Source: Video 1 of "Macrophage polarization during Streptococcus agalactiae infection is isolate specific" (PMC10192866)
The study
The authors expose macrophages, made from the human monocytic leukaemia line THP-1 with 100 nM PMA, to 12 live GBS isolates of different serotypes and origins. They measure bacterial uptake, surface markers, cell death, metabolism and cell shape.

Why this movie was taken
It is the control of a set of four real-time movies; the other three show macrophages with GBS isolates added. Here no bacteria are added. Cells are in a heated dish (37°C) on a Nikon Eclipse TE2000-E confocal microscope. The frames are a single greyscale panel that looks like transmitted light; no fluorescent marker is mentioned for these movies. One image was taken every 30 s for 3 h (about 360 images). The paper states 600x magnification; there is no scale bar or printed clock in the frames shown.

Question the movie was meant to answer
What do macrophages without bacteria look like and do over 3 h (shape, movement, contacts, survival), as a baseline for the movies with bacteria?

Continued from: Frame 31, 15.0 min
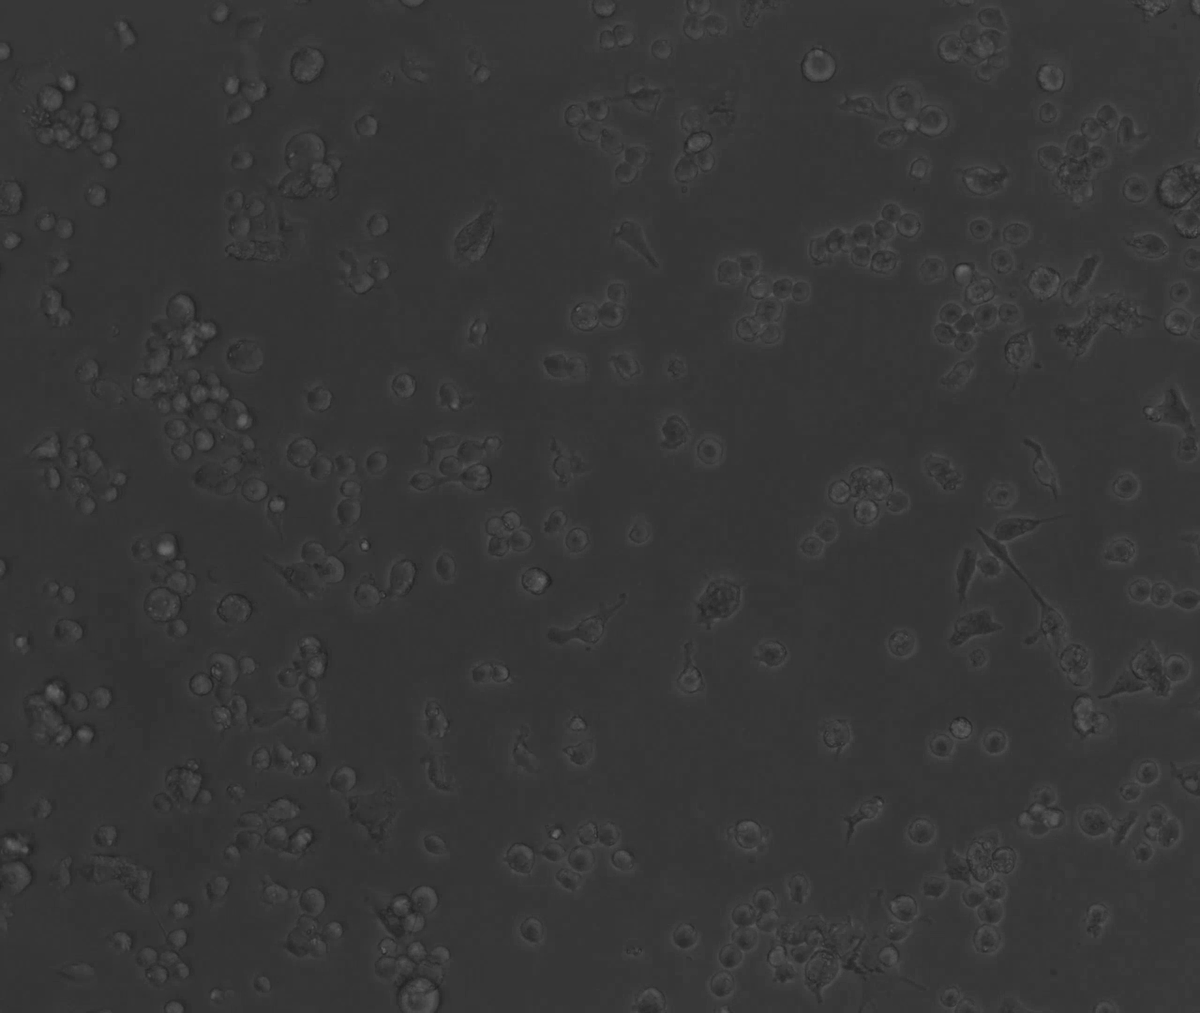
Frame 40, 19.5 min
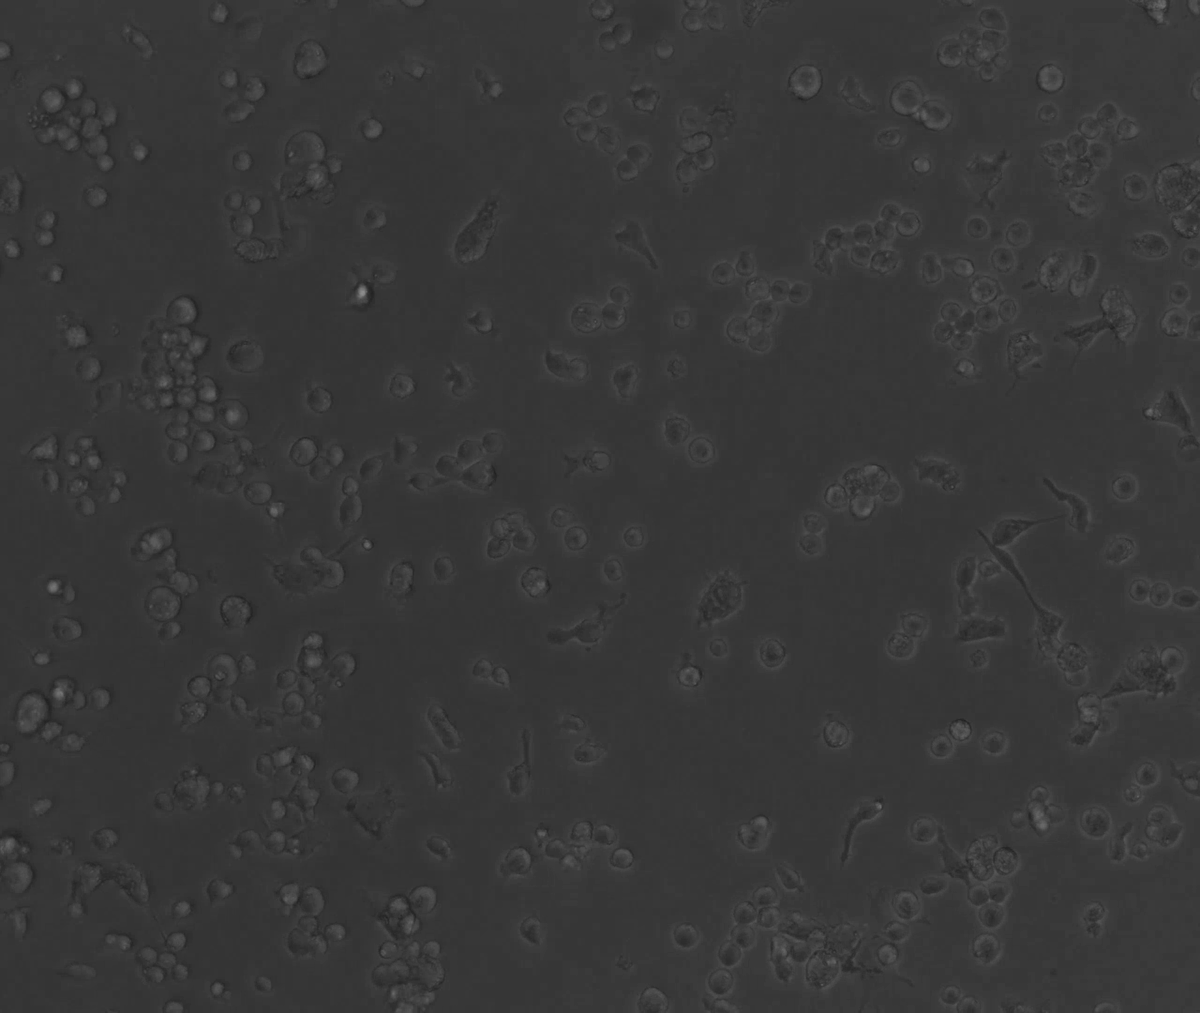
Polarisation among the uninfected macrophages now goes further, probably as protrusion becomes confined to one end while the rest contracts. The small branched cell above the lower-right clusters stretches into a long, curved spindle by about 17 min and stays that way. The ragged cell near the upper-right clusters gains a broad front with a narrow trailing process, a shape typical of migrating cells, though one interval cannot show net crawling. A faint cell in the lower middle also draws out a long process.

The lollipop cell takes up most of its process, so the anchorage that outlasted body contraction is itself temporary. In a left-edge cluster, a lumpy cell resolves into a smooth-edged oval by 17 min, which favours reversible surface activity over terminal blebbing. Below the large left cluster, a pointed cell spreads into a wide sheet against its round neighbours.

A round cell joins an isolated one in mid-field by 17 min, and small bright cells appear in open gaps, probably by drifting. No clear lysis is seen.

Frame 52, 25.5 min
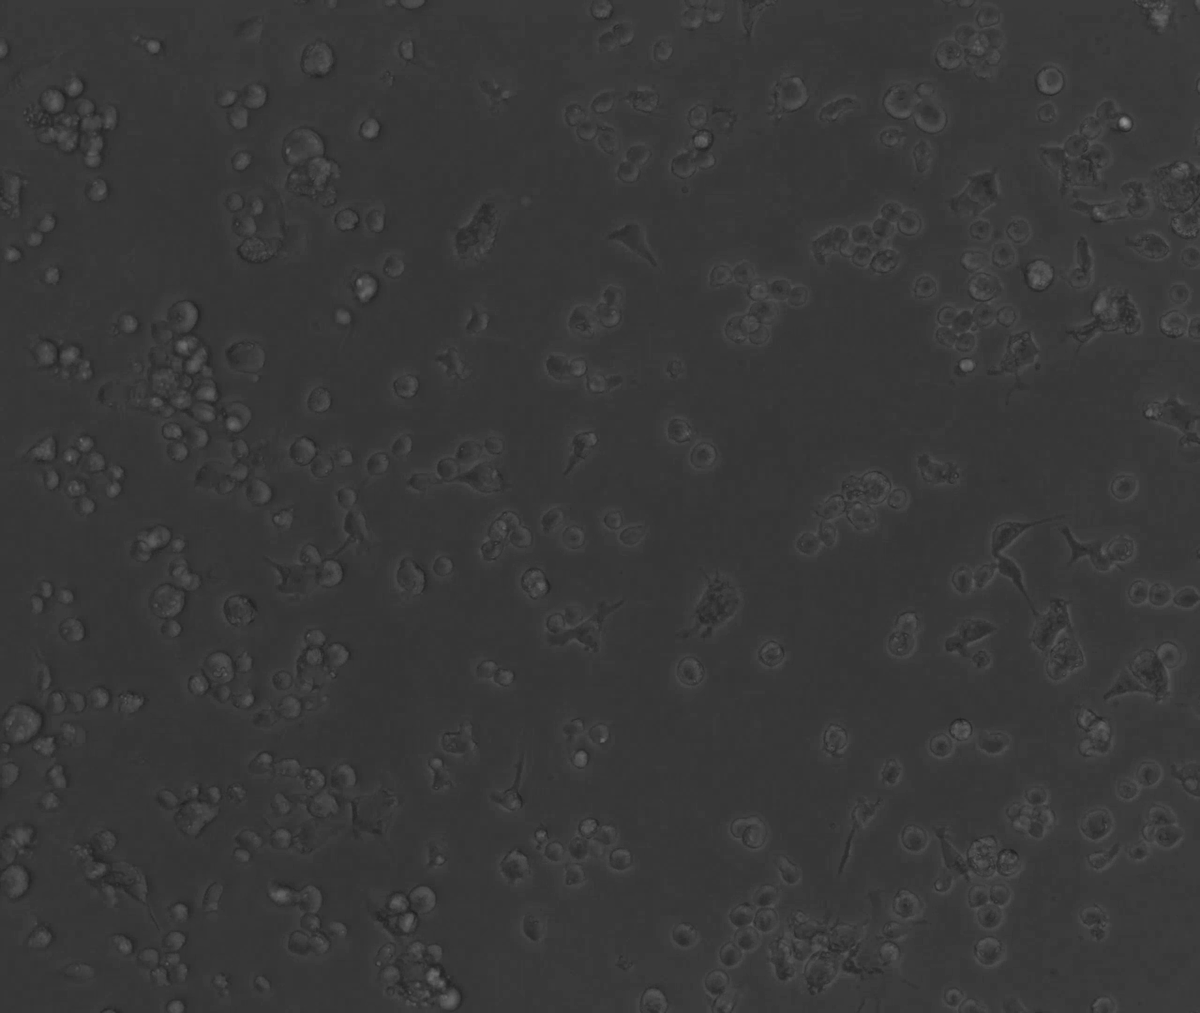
Contacts are being remade while single macrophages keep changing shape, probably because moving edges bring cells within reach of each other. Below the large left cluster, an elongated cell extends toward the process of a spread neighbour and meets it by 22.5 min; they remain joined at 25.5, suggesting adhesion, though fusion cannot be judged. Two rods in the lower left-centre draw together by 21.5 min and become shorter and more ragged.

A small cell near the left edge covers two or three body widths, in uneven steps and changing outline, before reaching a row of round cells. Its neighbours barely move, which favours crawling over bulk flow, although this is fast for a macrophage and loose attachment remains possible.

The curved cell beside the branched group becomes forked and touches a round cell, while the vertical spindle shortens and the cells at its lower end broaden. The lollipop cell completes process withdrawal and stays round and intact. No clear lysis is seen.

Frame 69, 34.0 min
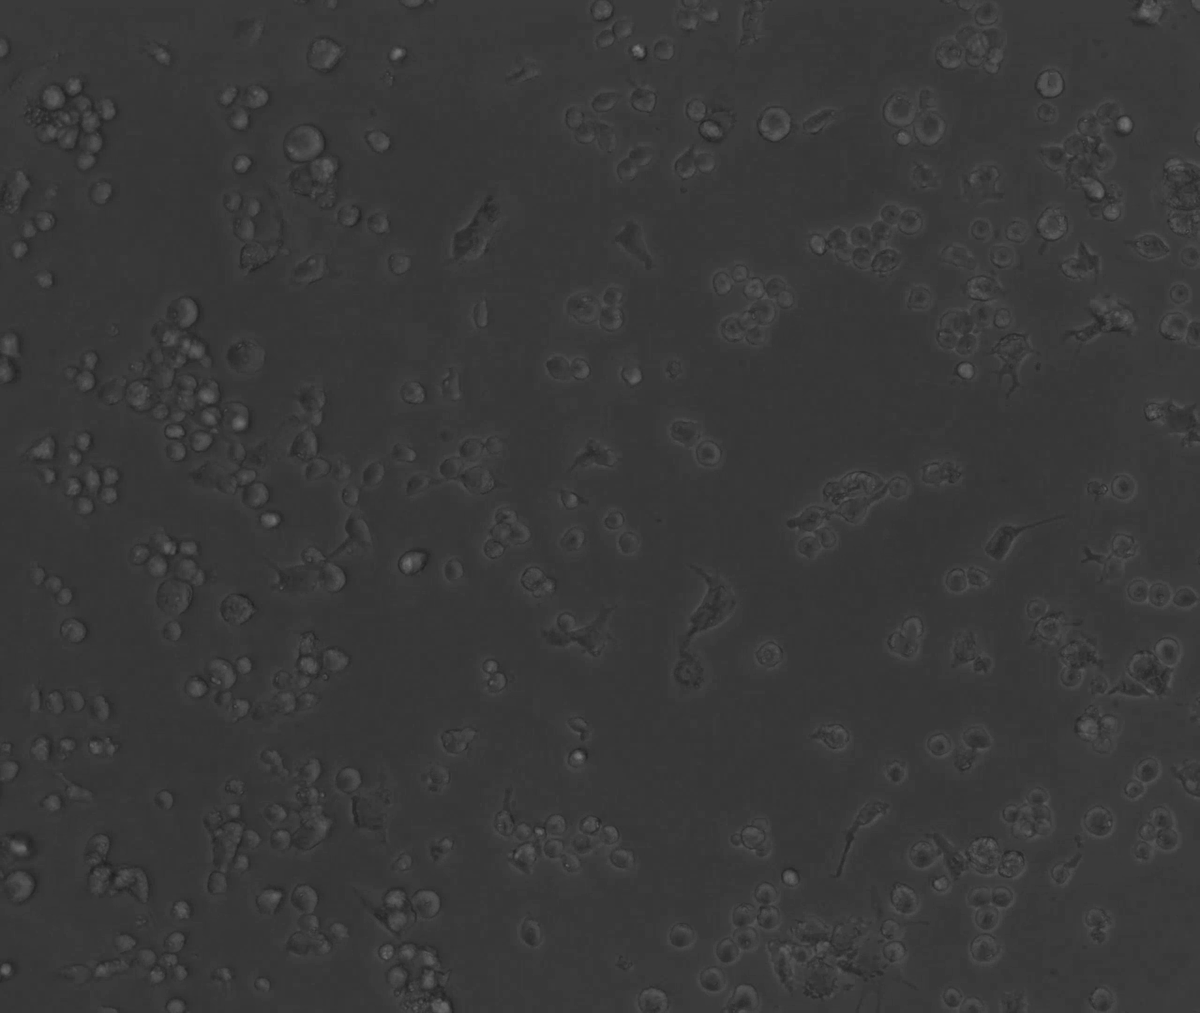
The uninfected macrophages are extending into new contacts, and cells that had looked passive now respond. The large mid-field cell stretches into a curved spindle whose tapered end meets the round former lollipop cell by about 30 min. That neighbour had already turned faint and ragged between 26.5 and 27.0, while a gap still separated them, so its rounding was reversible but touch did not start its spreading. Right of the large left cluster, two compact cells also become elongated, probably as adhesion and actin protrusion take over.

Contraction dominates elsewhere. In the branched group, the long link gives way: the thin spindle parts from its tailed neighbour by about 28.5 min, loses its upper anchorage and shortens toward the ragged cell at its other end, becoming a small round cell beside it by 32.5. The link therefore joined two cells, and its older end probably released under tension. The tailed neighbour keeps a compact body and its long process, while the broad cell below gathers into a smaller, ragged body. An oval cell left of mid-field turns lumpy, then compact and bright, which could mean rounding, partial detachment or early death.

A large round cell disappears by 32.5 min after shifting out past the left edge, so its loss is not evidence of death. No clear lysis is seen.

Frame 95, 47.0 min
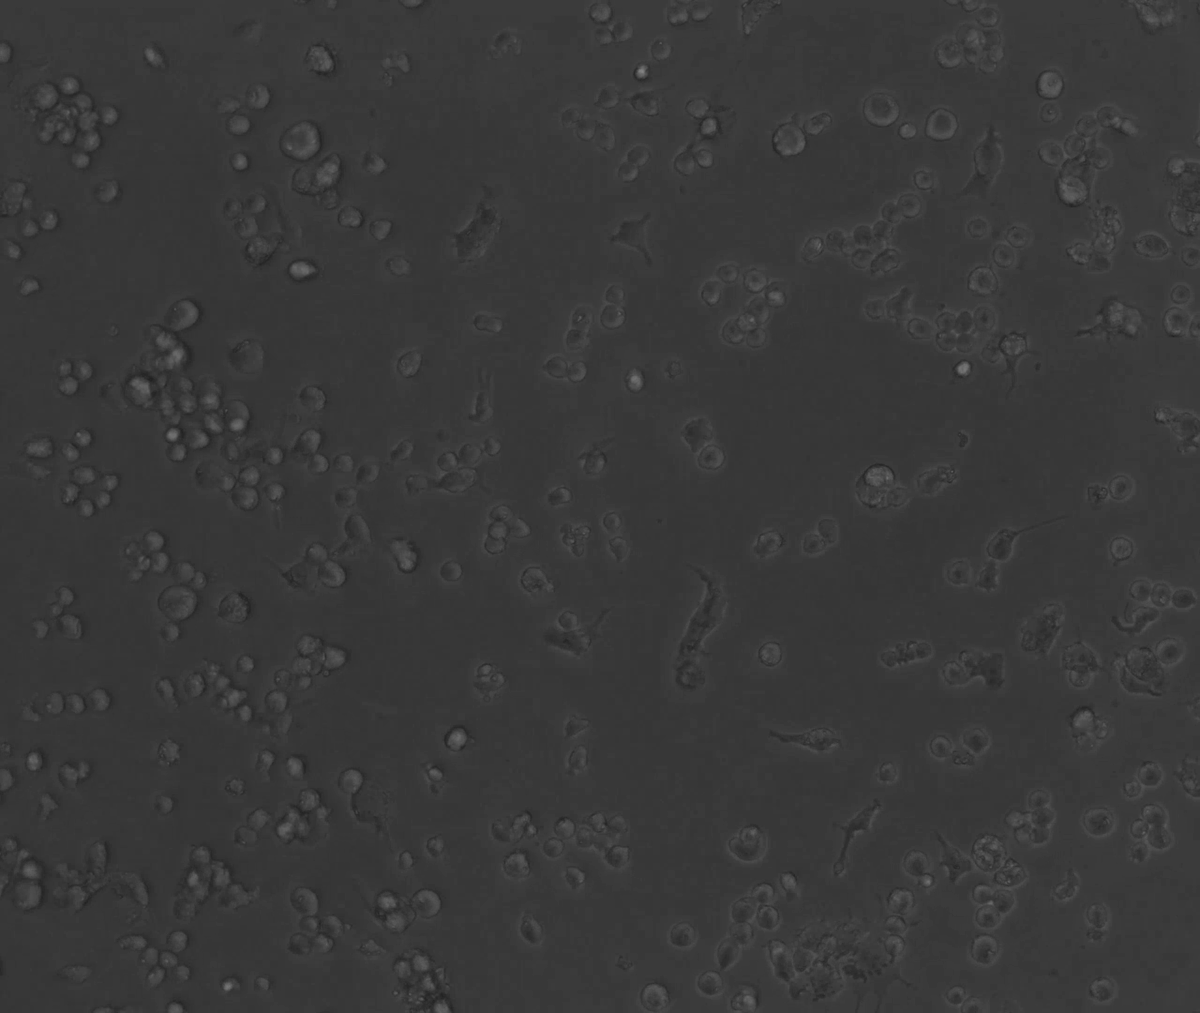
A macrophage apparently dies here without bacteria. A round mid-field cell, smooth-edged at 39.0 min, breaks into several lobes within about a minute; these stay together and shrink toward a cluster of small bodies by 47.0. Fragmentation into separate bodies fits apoptosis, although no marker confirms it. To the right of the mid-field spindle, another cell blebs and stretches from about 37 min but keeps moving, so blebbing alone does not settle a cell's fate.

Elsewhere macrophages become more polarised. Below the upper-right clusters, a ragged cell broadens, narrows, spreads again and becomes a tailed spindle by 47.0 min; farther down, a nearly round cell draws out a long process by 42.5. Both fit actin protrusion becoming confined to one axis. A ragged cell on the right leaves its round neighbour by 36.0; the neighbour stays put, favouring crawling over bulk flow.

The elongated granular group right of mid-field contracts abruptly between 36.0 and 38.5 min, separating from smaller cells that later round up. Two bodies lie side by side in it at 38–42 min and overlap within one outline by 47.0, which favours stacking over a vacuole.

The curved mid-field spindle has kept its contact about 17 min, and the bright cell flagged as possibly dying is lumpy but intact.

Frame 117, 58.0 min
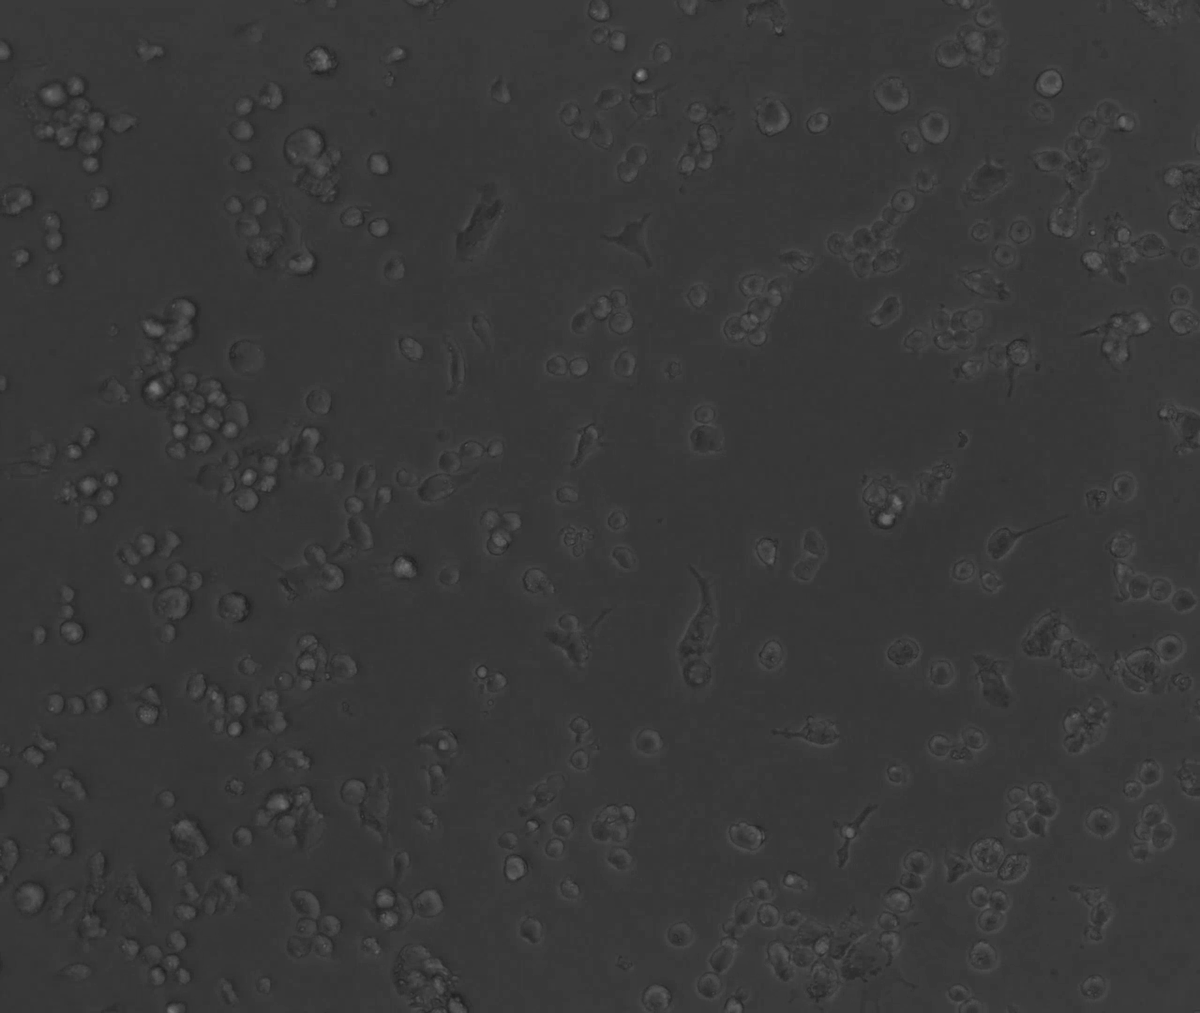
Round, weakly spread macrophages are still able to attach and flatten without bacteria, while already spread ones keep cycling. Below the upper-right clusters, a round cell becomes ragged by 49.0 min and elongated by 50.5, staying so; within the clusters, a large raised cell turns angular from about 54.5, then looks flatter and elongated at 58.0. Actin protrusion with new adhesions probably drives both. Nearby, the tailed spindle becomes a rod, then a star, then a ragged oval, while another tailed cell gathers into a thick, bright body by 54.5 and re-lobes.

In the granular group right of mid-field, the single bright round body gives way to two or more by about 52 min. That makes one simple vacuole less likely and again fits cells sliding over each other, though an engulfed cell remains possible.

The cell that had been blebbing gathers into a sharp-edged oval by 54.5 min, so prolonged blebbing need not end in immediate fragmentation. The fragmented mid-field cell shows no such recovery: its small bodies stay where they are. A long process farther down persists throughout, and the mid-field spindle keeps its contact for about 28 min. The possibly dying bright cell remains intact and regains pointed edges, weakening that reading.

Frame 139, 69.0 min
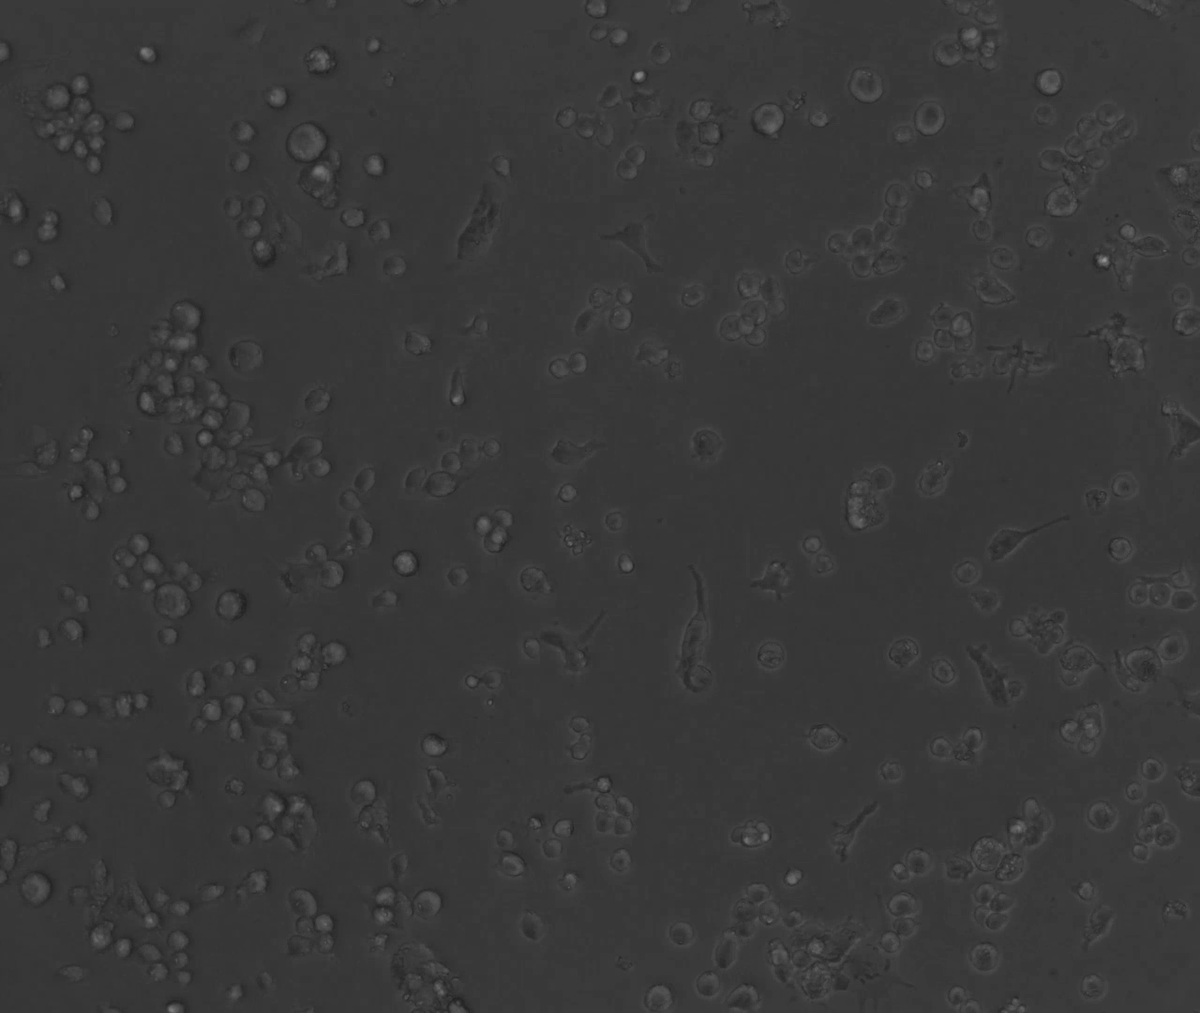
Uninfected macrophages can rebuild the cell body while a process stays anchored, as expected if local adhesions turn over more slowly than the actin and myosin driving the body. The clearest case is the long-tailed cell right of mid-field: its body is now a teardrop, yet the tail tip lies where it did at the start. Below the upper-right clusters, a cell with a sideways process goes from lobed to a flat triangle, a rounded body, an elongated sheet and finally a ragged star. From 64.5 min, however, that process lies beside the body as a dark strip with its own ruffled end, so it may be a separate thin cell or a process left behind. Beside it, a round tailed cell flattens by 60.0 min and stays branched. Above them, a broad ragged cell narrows and gathers into a small bright body by 67.0, probably as contraction overtakes spreading.

The granular group right of mid-field stays as bright as before, but its bright bodies shift into a line along one side, beside a now distinct round cell. This supports stacking, though engulfed material remains possible.

The mid-field spindle's contact reaches about 39 min. The earlier bright cell rounds again, intact. A small cell near the right edge becomes smaller and brighter; condensation during death or partial detachment could explain it. No new fragmentation is seen.

